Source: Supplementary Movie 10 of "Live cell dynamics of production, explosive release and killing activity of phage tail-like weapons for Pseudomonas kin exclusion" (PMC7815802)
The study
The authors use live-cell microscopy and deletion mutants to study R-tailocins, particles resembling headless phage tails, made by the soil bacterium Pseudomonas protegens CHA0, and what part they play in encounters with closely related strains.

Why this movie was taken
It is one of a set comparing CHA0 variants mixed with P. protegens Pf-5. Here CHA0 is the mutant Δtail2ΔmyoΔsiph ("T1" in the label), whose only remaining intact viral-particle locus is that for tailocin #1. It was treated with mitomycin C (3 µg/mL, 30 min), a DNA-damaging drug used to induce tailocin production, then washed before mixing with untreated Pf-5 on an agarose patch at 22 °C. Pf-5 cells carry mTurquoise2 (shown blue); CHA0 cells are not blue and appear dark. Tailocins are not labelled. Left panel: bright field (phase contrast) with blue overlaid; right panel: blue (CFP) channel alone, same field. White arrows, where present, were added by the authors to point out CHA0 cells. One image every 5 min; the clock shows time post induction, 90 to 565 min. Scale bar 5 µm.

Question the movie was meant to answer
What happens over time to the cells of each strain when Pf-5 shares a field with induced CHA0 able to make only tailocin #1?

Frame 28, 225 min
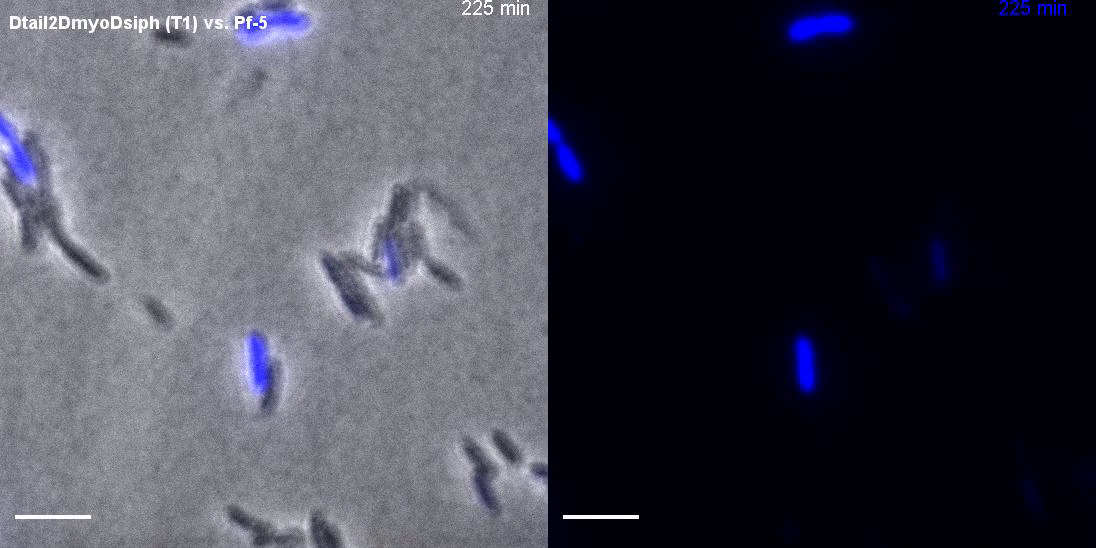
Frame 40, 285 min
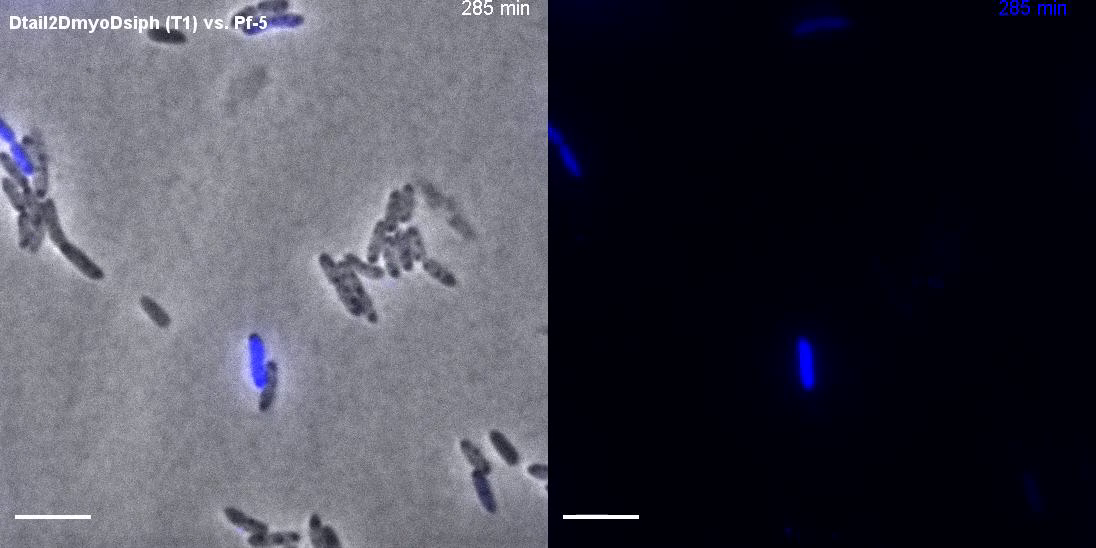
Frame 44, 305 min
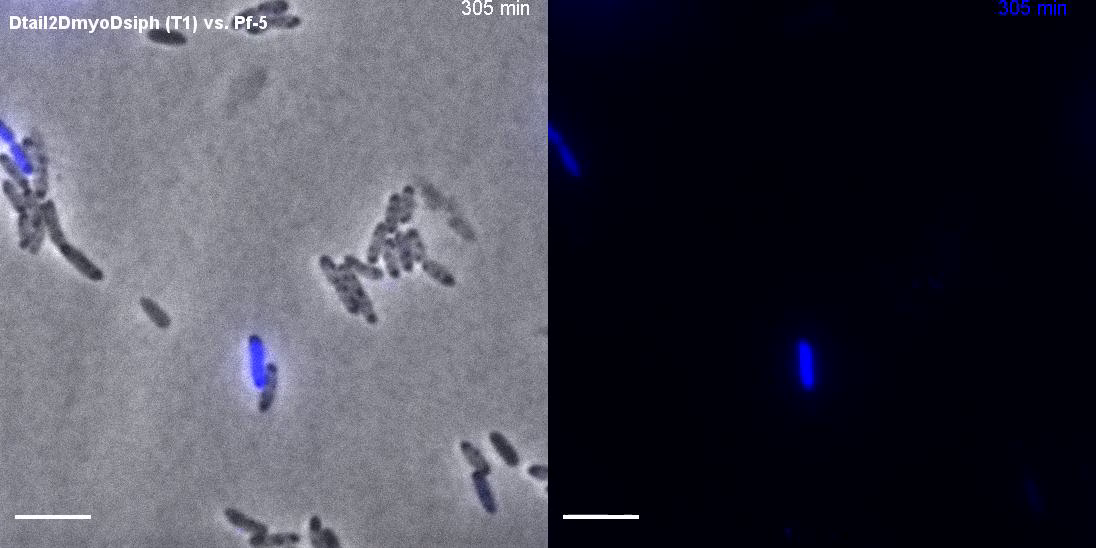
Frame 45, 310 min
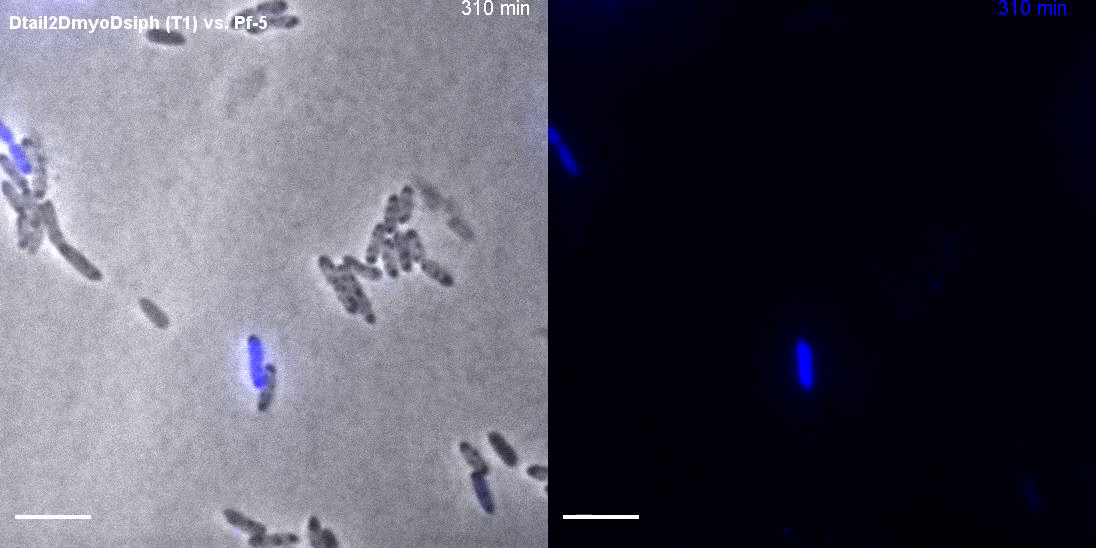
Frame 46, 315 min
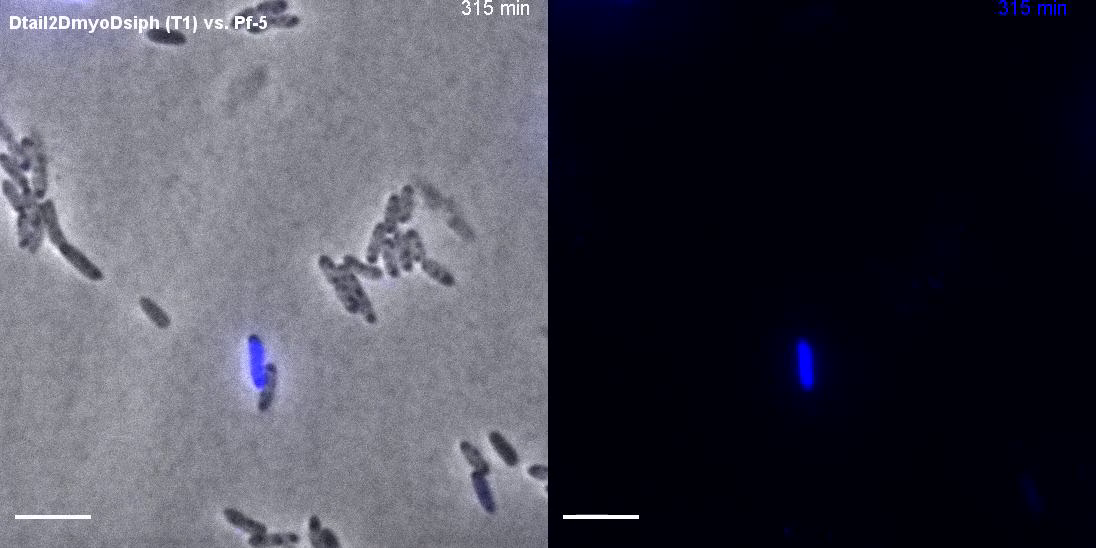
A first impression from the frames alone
Several Pf-5 cells lose mTurquoise2 in two abrupt steps separated by a long flat plateau. Seen: the top pair falls sharply between 235 and 240 min, holds its residue to 290, then empties by 295. The left-edge segments drop by 265-275, hold, then empty at 310-315. The lower-right rod keeps a faint trace from 205 until 335-340. A hole that stayed open should drain soluble protein continuously. Inference: the first breach reseals, is blocked or leaves protein trapped in a compartment, and a second event then ends retention. The plateau could last as long as a de-energised membrane holds. A second tailocin hit or Pf-5's own holin/endolysin could supply the second step.

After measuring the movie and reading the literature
Some killed bacteria lose their contents in stages
A few bacteria killed in an attack by a related strain suddenly lost part of a fluorescent protein, kept the rest for about 40 minutes to two hours, and then lost that too, which may mean that the first breach closed again.

The tests that would settle the mechanism (dye entry, FRAP, membrane potential, Pf-5 without its lysis genes) cannot be run on these movies, and phase contrast, the only indirect test, is mixed. What follows is therefore firm on the staged loss and tentative on its cause.

When CHA0 cells able to make tailocin #1 burst, nearby Pf-5 cells lose their blue protein. Many go dark in one or two 5-min frames. Four objects in the main movie do not. The top bent pair falls at 235-240 min, holds a residue to 290 and is empty at 295. The left joined pair falls over 265-275, holds to 310 and is empty at 315. The central rod falls at 215-220 and a little more at 230-235, and is empty at 275. The lower-right rod takes 15-20 min over its first loss, then holds about 120 min and is empty at 340. Plateaus are 19-101 counts above the surround, against 1.5-4 when empty, so autofluorescence and neighbour glow fail.

Cells are clipped before the first fall, so retained fractions are upper limits. One unsaturated cell in Movie 5 repeats the pattern: 127 to 66, 55-71 for 75 min, then 71 to 22. It touches bright neighbours and was not surround-subtracted. That is 5 objects in 2 of 6 movies; Movies 6, 7 and 9 gave no clean case, and Movie 11, without killing, none. A lower-left cell in the main movie faded over 20 min with no plateau, so staged loss is not general.

The best reading, about even odds, is that the first breach closed and a separate failure followed. A hole that drains much of the protein in minutes should not hold the rest for an hour or more (inference). The residue fills the cell in the main movie. Phase contrast fits in the left pair and central rod but not in the lower-right rod, and one fully emptied cell kept its phase contrast. Bound protein or a partial loss of fluorescence remain possible. The cause of the second step is untested.

The source scores Pf-5 as live or ghost; Supplementary Fig. 4b draws this field that way, and its 'two-step lysis' concerns producers. The nearest opened work is an abrupt partial dye drop and plateau in E. coli under LL-37; R-pyocin killing is described as single-hit depolarisation. Transient breaches are known elsewhere (abstract). New here is the staged loss in tailocin-killed cells. The search was limited to open papers.

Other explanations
1. The residue is bound or immobile protein while the soluble pool leaves through a hole that stays open; later collapse frees it. About 25%. For: Movie 9 ghosts keep bright foci; the lower-right residue is small after a trailing loss. Against: in the main movie it is smooth, cell-wide and disappears in one interval.
2. Step 1 is partial loss of fluorescence (chemical or ionic quenching), only step 2 is protein loss. About 15%. For: unchanged phase at step 1 in the lower-right rod. Against: residues differ widely between cells; mTurquoise2 is acid-tolerant (established knowledge, not tested here).
3. Neighbour glow or overlapping cells. Under 5% for the four main-movie objects. About 15% for the Movie 5 cell, which is touched by bright neighbours; these were judged unchanged by eye only at 355 and 375 min. This does explain the candidates in Movies 6 and 9.
4. Focus, bleaching, scaling or splice. Under 5%: different cells step at different times while others in the same frame do not.
5. Trigger of step 2 (another tailocin hit, Pf-5's own holin/endolysin, wall decay): cannot be told apart.

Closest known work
Nearest opened: PMC5509375 (LL-37 on E. coli; passages). Same: single-cell signal drops abruptly by about 60% at inner-membrane permeabilisation and then stabilises, by an unknown mechanism. Differs: a small dye, a peptide, and no second loss in the passages read. Left as new: staged loss of a cytoplasmic protein in tailocin-killed cells.
PMC12694933 (R-pyocin primer; passages): single-hit depolarisation and rapid death, inner membrane perhaps not fully pierced. Differs: no staged protein loss in the passages read.
PMC7815802 (source; passages): same cells, live or ghost only.
PMC11292251 (calcein leakage from single E. coli): abstract seen; opened for keywords without a match, so its traces are unread and may be closer than shown here.
PMC12663178 (transient E. coli membrane disruption by cavitation) and PMC10865782 (lambda holin, sudden lysis to rod-shaped ghosts): titles and abstracts only. Transient breaches that close are thus a known kind of event.

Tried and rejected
Per-pixel two-step detector found the main-movie objects but also many glow pixels at cell edges; used only to list candidates. Movie 6 candidate (250->63->25) rejected: its second step coincides with loss of bright neighbours. Movie 9 left-end cell (195->104->80->53-64->1) rejected for the same reason, though part of its fall may be real. The rise during plateaus rejected as evidence of new synthesis: an unbreached cell rises too. Phase contrast rejected as an independent measure of step 1: 2 of 3 usable objects fit, 1 does not, and the one-step cell shows it can miss full loss.

